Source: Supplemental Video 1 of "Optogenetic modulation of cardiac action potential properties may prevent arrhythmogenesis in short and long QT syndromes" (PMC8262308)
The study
The authors make heart muscle cells from human induced pluripotent stem cells (hiPSC-CMs), from healthy donors and from patients with long or short QT syndrome. They add light-sensitive ion channels and test what timed light does to the cells' electrical activity.

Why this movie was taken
It belongs to the experiments with prolonged, continuous illumination. The hiPSC-CMs express channelrhodopsin-2 (ChR2), a cation channel opened by blue light, delivered by lentivirus as a fusion or co-marker with GFP. The cells are paced by electrical field stimulation at 1 Hz, and blue light (470 nm in the paper's single-cell work) is on for part of the movie. The view is a single greyscale panel that looks like transmitted light; no fluorescent marker is evident in the two frames seen. Cell movement is the visible readout. On-screen text, partly faded in the last frame, mentions field stimulation at 1 Hz. The donor line, frame interval and scale are not stated.

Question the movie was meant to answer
How do paced ChR2-expressing cardiomyocytes behave with and without prolonged blue light?

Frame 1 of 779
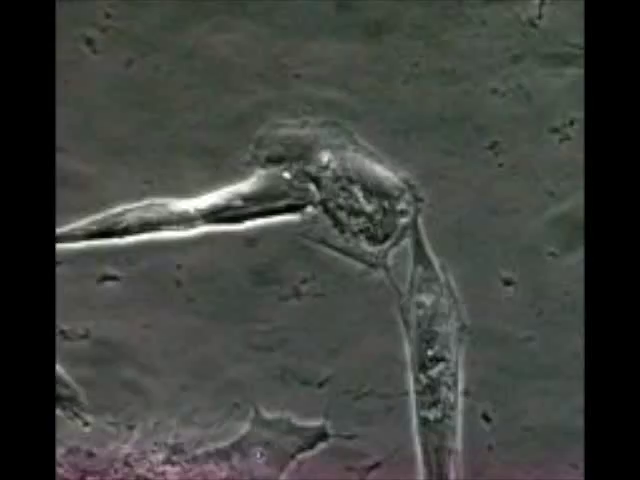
A small chain of human stem-cell-derived cardiomyocytes is being filmed, sparse enough that each contraction should show as shortening or tugging. A long, tapering cell or bundle, thick enough to carry a strong phase halo, meets a granular cell body at a bend, and a flatter, granule-filled process continues away from it. These parts touch and may be electrically coupled through gap junctions, though the image cannot show that. A thinly spread cell nearby could be a cardiomyocyte or a non-muscle cell.

In cardiomyocytes generally, each field pulse depolarizes the membrane, opening sodium and then L-type calcium channels. Calcium entry triggers release from the sarcoplasmic reticulum and the myofilaments shorten; potassium currents then repolarize the cell, sodium channels recover, and calcium removal lets it relax. At 1 Hz this should repeat every second.

ChR2 adds a light-gated cation current reversing near 0 mV. Sustained light could therefore hold the membrane depolarized, keep sodium channels inactivated and prevent pulses from capturing; a weaker current might only alter beating.

The cells are intact, attached and extended, with smooth, continuous borders. One still cannot separate diastole from contraction, nor establish whether pacing or light is on, so this shape serves only as the reference for later movement.

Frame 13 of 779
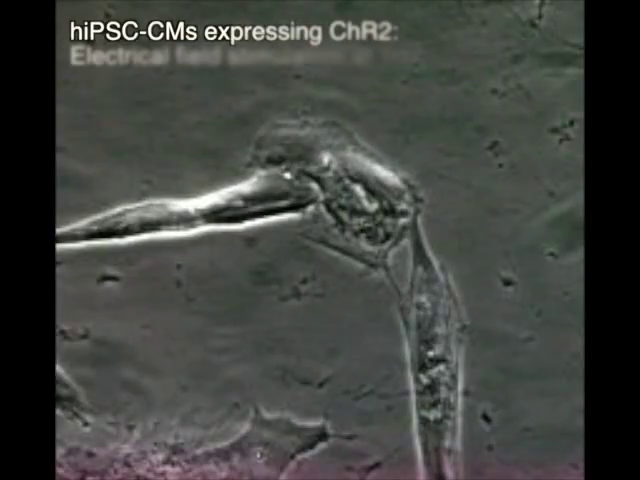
The cardiomyocyte at the bend probably begins to contract late in this interval. After little movement at first, its granular interior shifts and regroups in the last few frames, and its junction with the tapering bundle changes shape. Granules in the flatter process also shift slightly, while the outer borders and the neighbouring spread cell stay put. That makes stage drift or a focus change a poor explanation and suggests shortening inside attached cells: myofilaments pull organelles along while adhesions hold the edges, so force shows first as internal strain. The near-simultaneous shift in the body and process could reflect electrical coupling, a shared field pulse or passive tugging.

The caption now appearing names electrical field stimulation, so this is probably a paced beat in which calcium release has just followed the action potential. One movement cannot establish 1 Hz capture or exclude spontaneous firing, and nothing yet indicates that blue light is on.

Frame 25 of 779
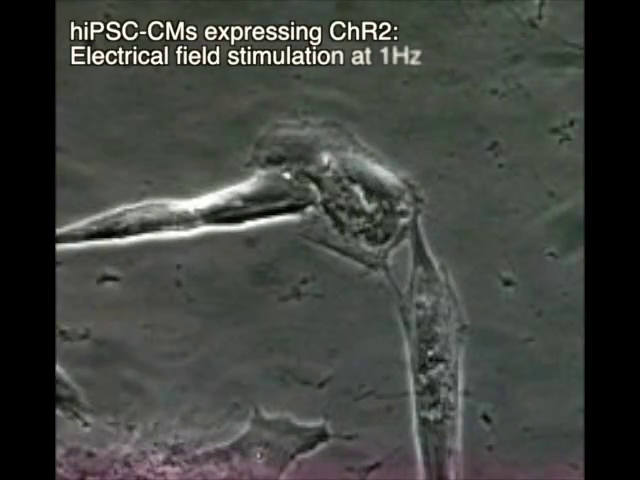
The granular cardiomyocyte completes its contraction and mostly relaxes here. Its interior keeps moving toward the border next to the flatter process until about frame 19, pauses briefly, then slides back, and by frame 25 it has recovered roughly four-fifths of the excursion. The end of the tapering bundle at the junction is drawn along and released with it, while the bundle's far part and the spread cell do not follow.

The return matters, because a reversible movement is what a beat should produce. Calcium released after the action potential lets the myofilaments shorten; as SERCA and the sodium-calcium exchanger remove it, the cell's elastic elements and adhesions pull the interior back to rest. Granules in the flatter process began their own displacement and return slightly earlier, so that cell or part is probably contracting as well.

The caption now reads in full as field stimulation at 1 Hz, so this is probably a paced beat. One complete cycle cannot yet show its rhythm, and spontaneous firing remains possible.

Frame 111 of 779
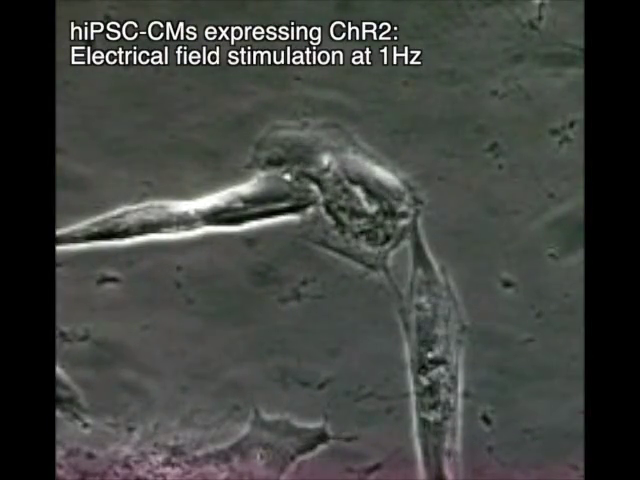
The cardiomyocytes are beating regularly, as cells captured by field pacing should. After finishing the earlier relaxation, the granular body contracts fully three times, peaking near frames 45, 67 and 91, and by frame 111 it is well into a fourth contraction. Each time its bundle-side part shifts toward the border next to the process, the bundle's end is tugged along, and everything returns to nearly the same resting place. The granules of the flatter process move in the same rhythm, sliding away from the body within about a tenth of a second of its own movement.

The beats come about 24 frames apart. If these are the 1 Hz pulses named in the caption, the movie plays at about 24 frames per second, and each contraction lasts about 0.4 s at half height. That leaves a clear rest before the next pulse, time enough for calcium to be pumped away and sodium channels to recover.

The spread cell does not move, so it is probably not contractile. Regularity alone does not exclude spontaneous beating at that rate, but no pulse appears to be missed. This rhythm is the baseline against which blue light can be judged.

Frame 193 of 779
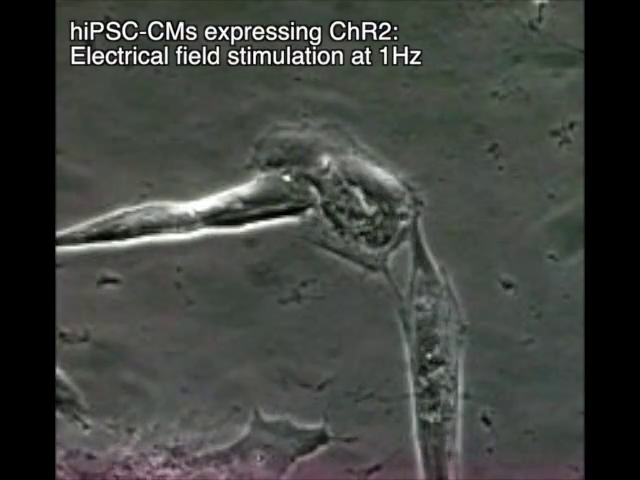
The cardiomyocytes keep beating once per pulse. The granular body contracts four times, peaking near frames 115, 139, 163 and 187, and the last frame catches it about three-quarters relaxed. The steady 24-frame spacing extends the earlier rhythm and fits 1:1 capture at 1 Hz.

Shortening is uneven within the body. The part beside the tapering bundle moves most, the border next to the process hardly at all, so the body shortens by pulling its bundle side toward a firmly held far edge, by only one or two percent of its length. The bundle's end is tugged a little and its far part stays put, which suggests passive stretch there rather than strong contraction. The granules of the flatter process slide the other way, away from the body, and peak just before it. That is easier to explain by active shortening in both parts than by one pulling the other.

A shared field pulse or gap-junction spread could account for the near-synchrony; the movement cannot tell them apart. The caption still names only field stimulation, so none of this involves ChR2 current.

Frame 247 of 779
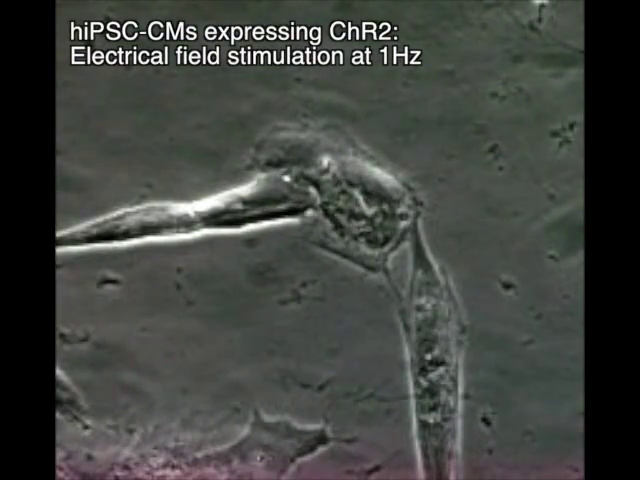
The cardiomyocyte chain completes two more paced beats and ends at rest. The granular body peaks near frames 211 and 233, with the process granules contracting in step, and by frame 247 the body is back at its resting position. The bundle's end follows each contraction at the junction, while the thin struts linking body to process barely move, as expected if they lie beside the firmly anchored edge.

Spacing and size match the earlier beats, so capture has been steady for ten consecutive pulses, with neither a dropped beat nor a shift in resting length. That means calcium release is repeatable and removal is complete within each cycle, and it gives a firm baseline before any light.

On this rhythm, the next contraction should begin at about frame 249. The caption still names only field stimulation, so any change from the next pulse onward would have to be judged against this regular one-per-second beating.

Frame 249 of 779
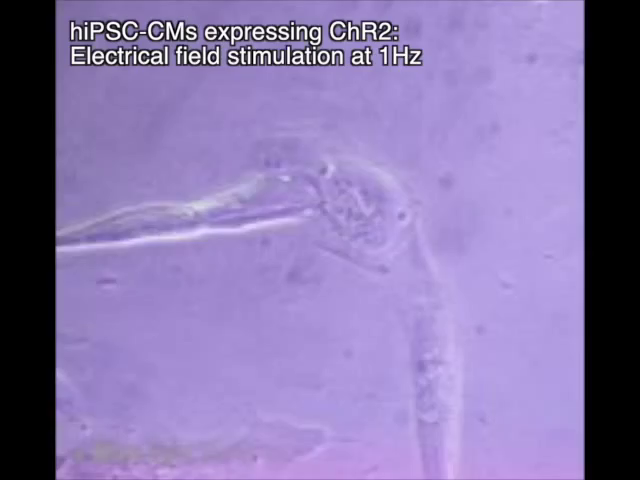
The cardiomyocytes have probably just entered the blue-light phase, so ChR2 should now be opening across their membranes. Between one frame and the next the whole field floods with light, cells and empty dish alike, which points to illumination rather than GFP or a cellular response. The caption does not yet mention light, so this remains an inference.

In other cells, ChR2 opens within milliseconds and then sags to a smaller sustained current. From a negative resting potential it carries inward current, mainly sodium, which could trigger an immediate action potential and then hold the membrane depolarized, leaving sodium channels inactivated.

No contraction is visible yet: the tapering bundle, granular body and flatter process keep their outlines. The fading of the fine struts and granules is lost contrast, not cell thinning. Calcium release and shortening lag depolarization by tens of milliseconds, so two frames may be too few to show a light-triggered twitch, and block of pacing cannot be judged.

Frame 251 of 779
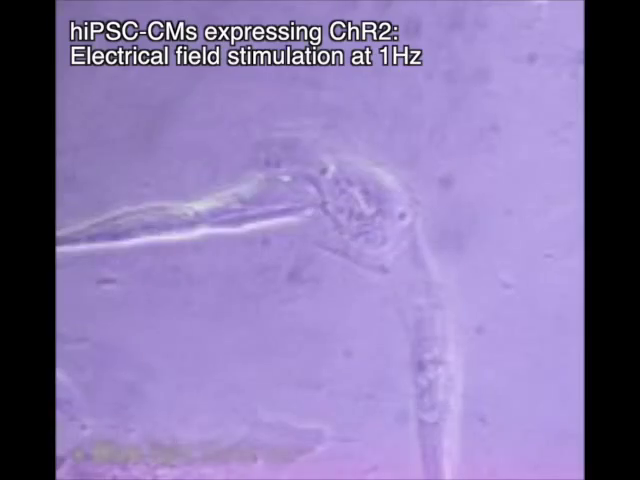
The granular cardiomyocyte is probably starting to contract just after light onset. Over these two frames its interior moves toward the border next to the process, by roughly a third of the coming full excursion of an ordinary beat or a little more, and the bundle's end at the junction begins to follow. The direction and speed match the upstroke of the beats before light, which argues against this being only the image settling after the brightness jump.

Two causes arrive together. ChR2 is probably now passing inward current, which could by itself carry the membrane to threshold and fire an action potential. The next field pulse was also due: contractions had come every 24 frames and the next was expected to begin at about frame 249. At about 24 frames per second less than a tenth of a second has passed, so the movement cannot say whether light, pulse or both triggered it.

A second caption is emerging over the spread cell, too faint to read, and fits a change of condition. Whether later pulses still capture cannot be judged yet.

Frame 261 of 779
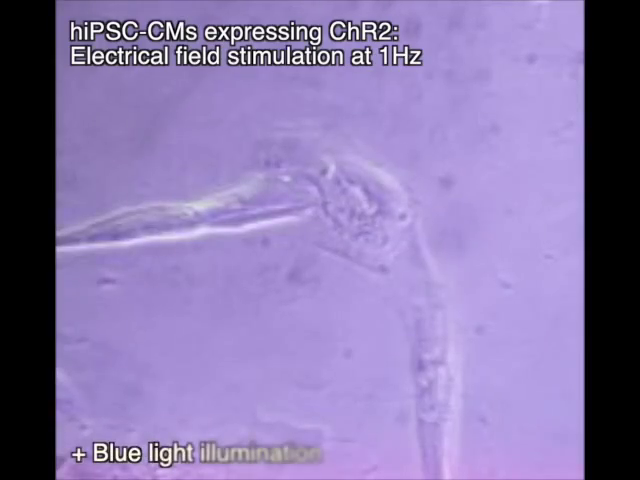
The cardiomyocytes make one full contraction as the blue light comes on. The granular body's interior keeps moving toward the border next to the process and reaches its greatest displacement at about frame 261, the bundle's end is drawn with it, and the process granules shift in their usual opposite direction. The excursion is at least as large as the beats before light. The emerging caption, "+ Blue light illumination", confirms the condition.

The contraction began within a tenth of a second of light onset and peaks about half a second after it. Its start fits the 1 Hz schedule, but the peak comes some four frames later than that schedule predicts. A captured pulse prolonged by ChR2 current, or an action potential fired by light, would each fit. In other ChR2-expressing cardiomyocytes, prolonged light first triggers an action potential and then a lasting depolarization with raised calcium (PMC6749684).

The light did not stop contraction at once, then; if it blocks excitability, the test is whether the next pulses still produce beats.

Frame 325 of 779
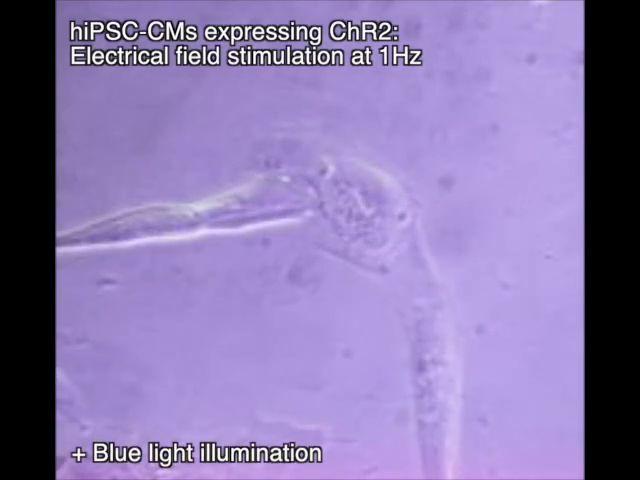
The cardiomyocytes relax from the light-onset contraction and then stop beating. The granular body recovers most of its excursion by about frame 269, within roughly a third of a second, but the last part creeps back over nearly another second, slower than in the beats before light. From about frame 290 the body, the bundle's end and the process granules stay still. On the earlier 24-frame rhythm, contractions should have peaked near frames 281 and 305 and another begun near 321; none appears.

Lost contrast cannot explain this, because the light-onset contraction was plain in the same illumination. Sustained ChR2 current probably holds the membrane depolarized, leaving sodium channels inactivated so that pulses fail, and most L-type channels inactivated too. In other ChR2-expressing cardiomyocyte cultures, prolonged local light likewise suppresses electrical activity, attributed to sodium channel refractoriness (PMC6749684). The slow tail might reflect delayed repolarization or lingering calcium entry.

The body settles near the position it held when the light came on, so calcium has been cleared well enough to avoid a visible contracture. Membrane voltage itself is not seen.

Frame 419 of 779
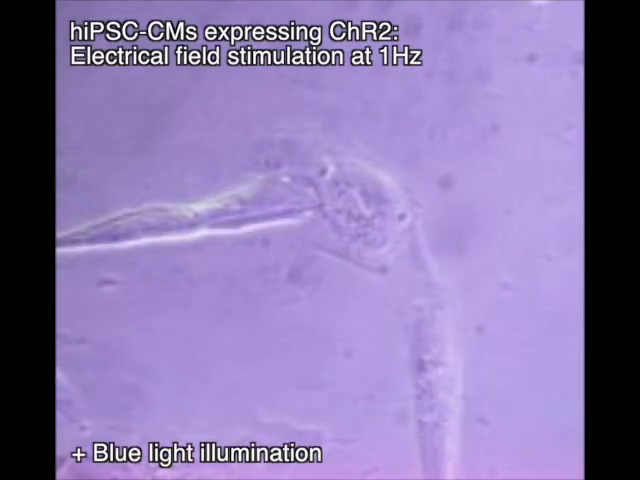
The cardiomyocytes stay mechanically silent under continuous blue light. The granular body, the bundle's end and the process granules show no contraction, although on the earlier rhythm four should have peaked in this stretch. Remaining fluctuations are less than a tenth of an ordinary beat and have no 24-frame rhythm, and nothing moves at the end beyond that.

This is what continued block of excitation should look like. Pulses, if still delivered as the caption says, now fail to raise enough calcium to shorten the myofilaments. ChR2 current that has sagged to its steady level, but still outweighs the repolarizing potassium currents, would keep sodium channels inactivated; a lower membrane resistance with ChR2 open would further blunt each pulse.

The silence is not contracture: the body holds near its resting position, so L-type channel inactivation together with SERCA and the sodium-calcium exchanger probably keeps calcium low. Movement alone cannot show that the voltage is depolarized rather than merely clamped away from threshold, but the loss of beats is clear against the regular beating before light.

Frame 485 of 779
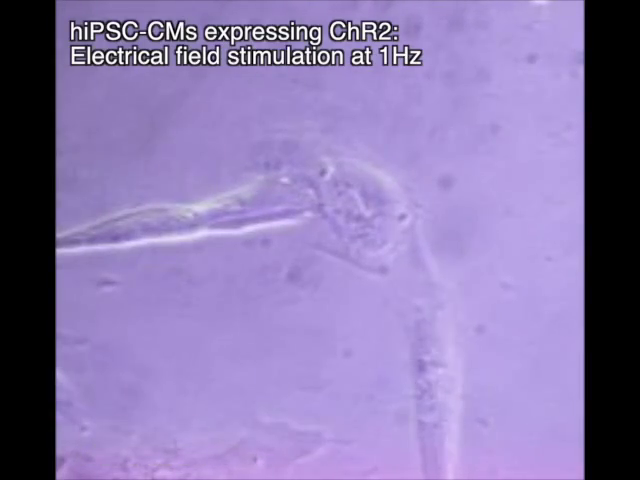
The cardiomyocytes remain silent, and the light is still on: the "+ Blue light illumination" caption fades out in the second half of the interval, but the field keeps its brightness. Three more contractions should have peaked here on the earlier rhythm, which makes nine in a row missing since the single beat at light onset. The granular body, the junction and the process show only a slow, slight drift.

The block therefore does not fade over about 10 s of light. ChR2's sustained current, smaller than its initial peak, is evidently enough to prevent visible contraction, and the cells neither escape with an occasional beat nor slowly shorten. That fits sodium channels held inactivated and little L-type calcium entry, though neither was measured here.

Since beating was regular before light, recovery is the remaining test. When the light ends, ChR2 should close within tens of milliseconds, letting potassium currents repolarize the membrane so that pulses can capture again. Resumption on the old pacing schedule would show that the pulses never stopped.

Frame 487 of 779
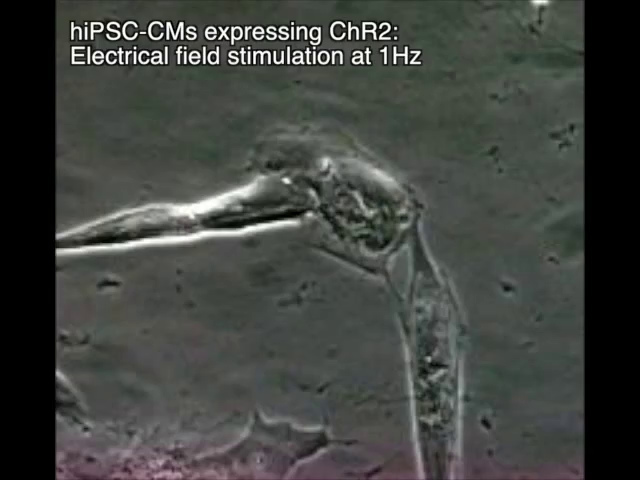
The cardiomyocytes have just left the blue-light phase, so their ChR2 channels should be closing. The whole field, cells and empty dish alike, drops back to its pre-light brightness within two frames, which points to the lamp switching off, and the caption now names only field stimulation.

In other cells, ChR2 closes within tens of milliseconds. Potassium currents, chiefly IK1 where these immature cells express enough of it, could then repolarize the membrane and free sodium channels from inactivation, so that a later pulse can capture.

No twitch is visible yet. The granular body sits at the same resting position as just before the light, so ten seconds of illumination left no lasting shortening. The fine struts to the process reappear in place, confirming that they had only lost contrast. On the old schedule the next contraction would start just about now; with under 0.1 s of darkness at about 24 frames per second, it is too soon to judge recovery.

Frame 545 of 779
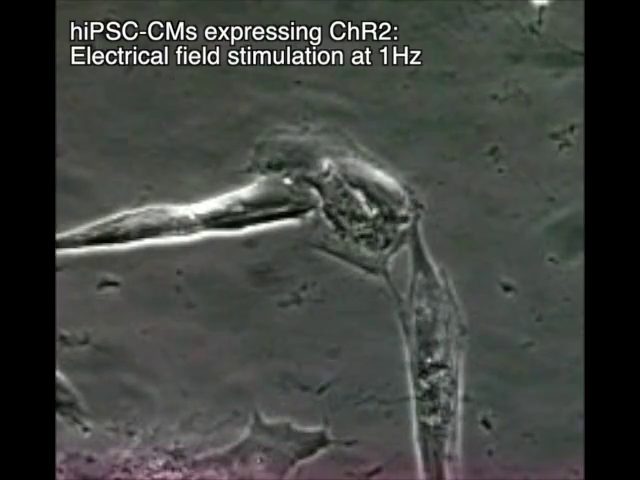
The cardiomyocytes rest for about a second after the light goes off and then resume beating. The granular body stays at its resting position until about frame 511, contracts to a peak near frame 521, relaxes fully by about 533, and is at the peak of the next contraction near frame 545. The bundle's end and the process granules move in the usual pattern, and the borders and the spread cell hold still.

The two peaks are 24 frames apart, the pacing interval. The first falls 288 frames, exactly twelve intervals, after the last beat before light, so the cells have rejoined the original pulse timing. That argues that pulses continued through the light and simply failed to evoke contraction, and that these are paced rather than spontaneous beats.

The contraction due right after lamp-off is missing, and the following one is full-sized. Probably the first pulse came before the membrane had repolarized and enough sodium channels had recovered, and a second later both had. The block is therefore reversible within about one pacing cycle, although its voltage basis is inferred.

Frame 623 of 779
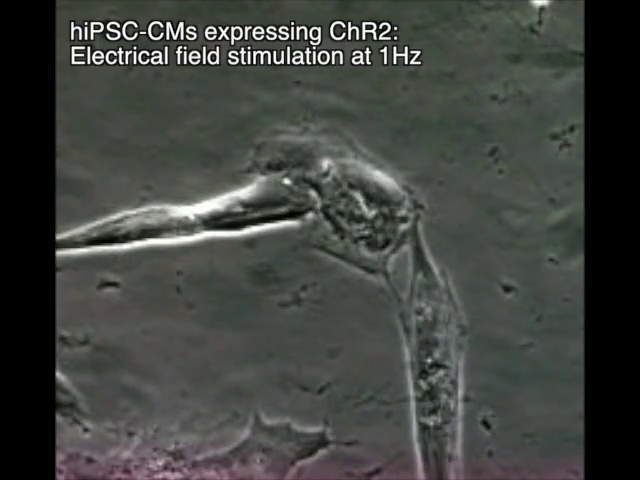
The cardiomyocytes beat steadily at the pacing rate again. Relaxing from the beat at the start of the interval, the granular body then contracts three times, peaking near frames 569, 593 and 617, and the last frame catches it about three-quarters relaxed. The process granules slide away from the body with each beat, and the bundle's end is pulled and released at the junction.

Peak spacing stays at 24 frames and no beat is dropped, so each 1 Hz pulse is capturing. The size of each excursion is comparable to, or slightly greater than, that before light, and every relaxation returns to the same rest. With ChR2 closed, sodium channels recover in each diastole, L-type current triggers calcium release, and SERCA and the sodium-calcium exchanger clear it as before.

Ten seconds of light and probable depolarization thus left no visible deficit in excitability, force or relaxation, and no contracture or detachment. Smaller changes in calcium handling would not show here.

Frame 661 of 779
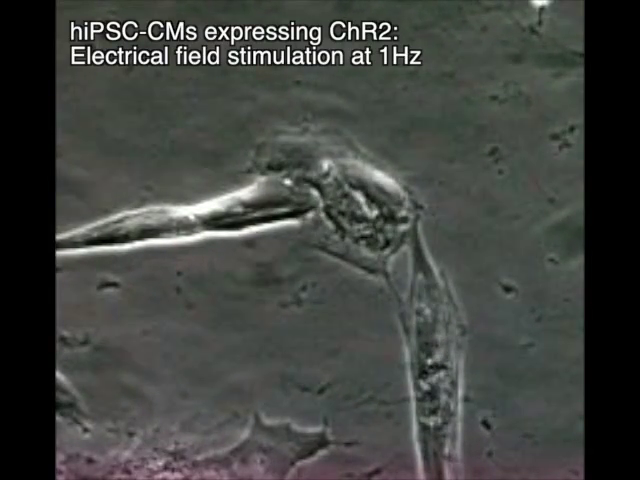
The granular cardiomyocyte continues to beat with each field pulse. It finishes relaxing near frame 627, contracts to a peak near frame 641, rests again at about frame 652, and by frame 661 has nearly completed the next contraction. The bright streak in its body moves with the surrounding granules toward the border next to the process in both, so that arrangement is the contracted one; the position it returns to is rest. The shading of the tapering bundle near the junction changes at the same moments because its end is being pulled.

The borders, the struts and the spread cell hold still. Reversible shortening of one or two percent inside a firmly attached cell produces just this internal movement: the myofilaments shift the organelles more than they move the adhesions.

The rhythm is the same as before the light, so ChR2 block has fully reversed as far as movement can show. A compression effect would not restrict itself to the contractile parts and leave the spread cell still.

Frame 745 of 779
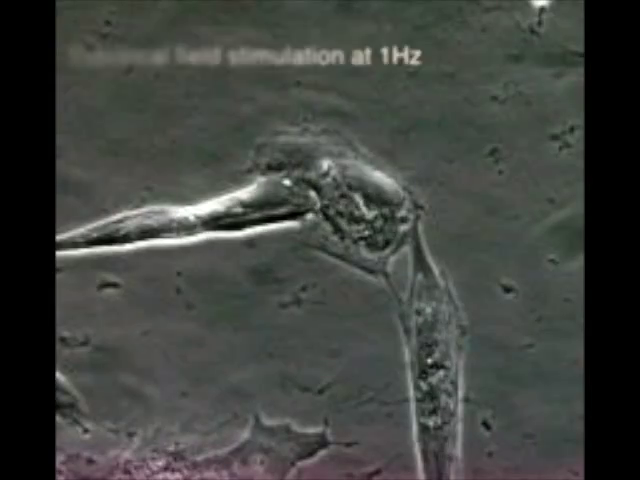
The granular cardiomyocyte keeps to the 1 Hz rhythm. It contracts four times, peaking near frames 664, 687, 711 and 734, each beat about 24 frames after the last, and by frame 745 it has nearly finished relaxing. The process granules move with it in the opposite direction, the bundle's end is tugged at the junction, and the outer borders, struts and spread cell hold still.

With these, ten consecutive contractions have followed the silence, matching the ten before the light in timing and roughly in size. Each pulse again leads to calcium release, shortening and full removal of calcium before the next. The regularity makes spontaneous beating unlikely, since it keeps the pacing interval and the timing set before the light.

The caption is fading with no new condition announced. The cells end at their original resting position, so the light interrupted beating without visible contracture or detachment. The movement shows that the loss of contraction is reversible; that ChR2 caused it by holding the membrane depolarized is the likely mechanism rather than something seen.

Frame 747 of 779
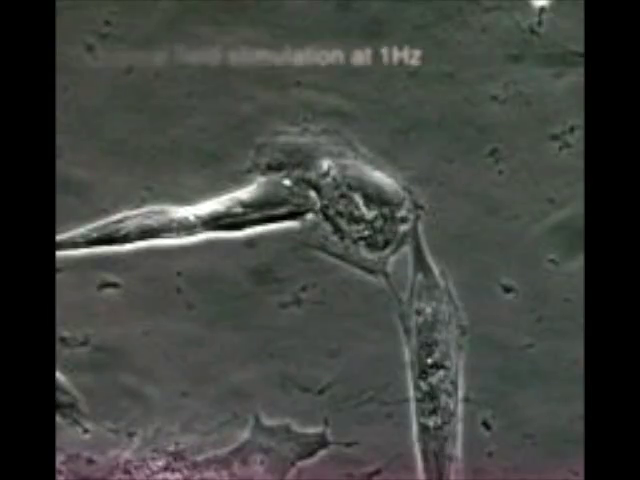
The granular cardiomyocyte finishes relaxing and reaches rest. Its interior moves the last small step back from the contraction that peaked about half a second earlier, while the junction, the flatter process and the struts are effectively still. Only the caption changes, fading further, and the field stays at its post-light brightness, so ChR2 is presumably still closed.

At about 24 frames per second these two frames span less than 0.1 s. The stillness is diastole between paced beats: calcium has been taken back up by SERCA and extruded by the sodium-calcium exchanger, the myofilaments are relaxed, and sodium channels are available for the next pulse, which on this rhythm is due within a few frames.

The body has returned to the position it held at rest before the light, so the last cycle was as complete as the first.

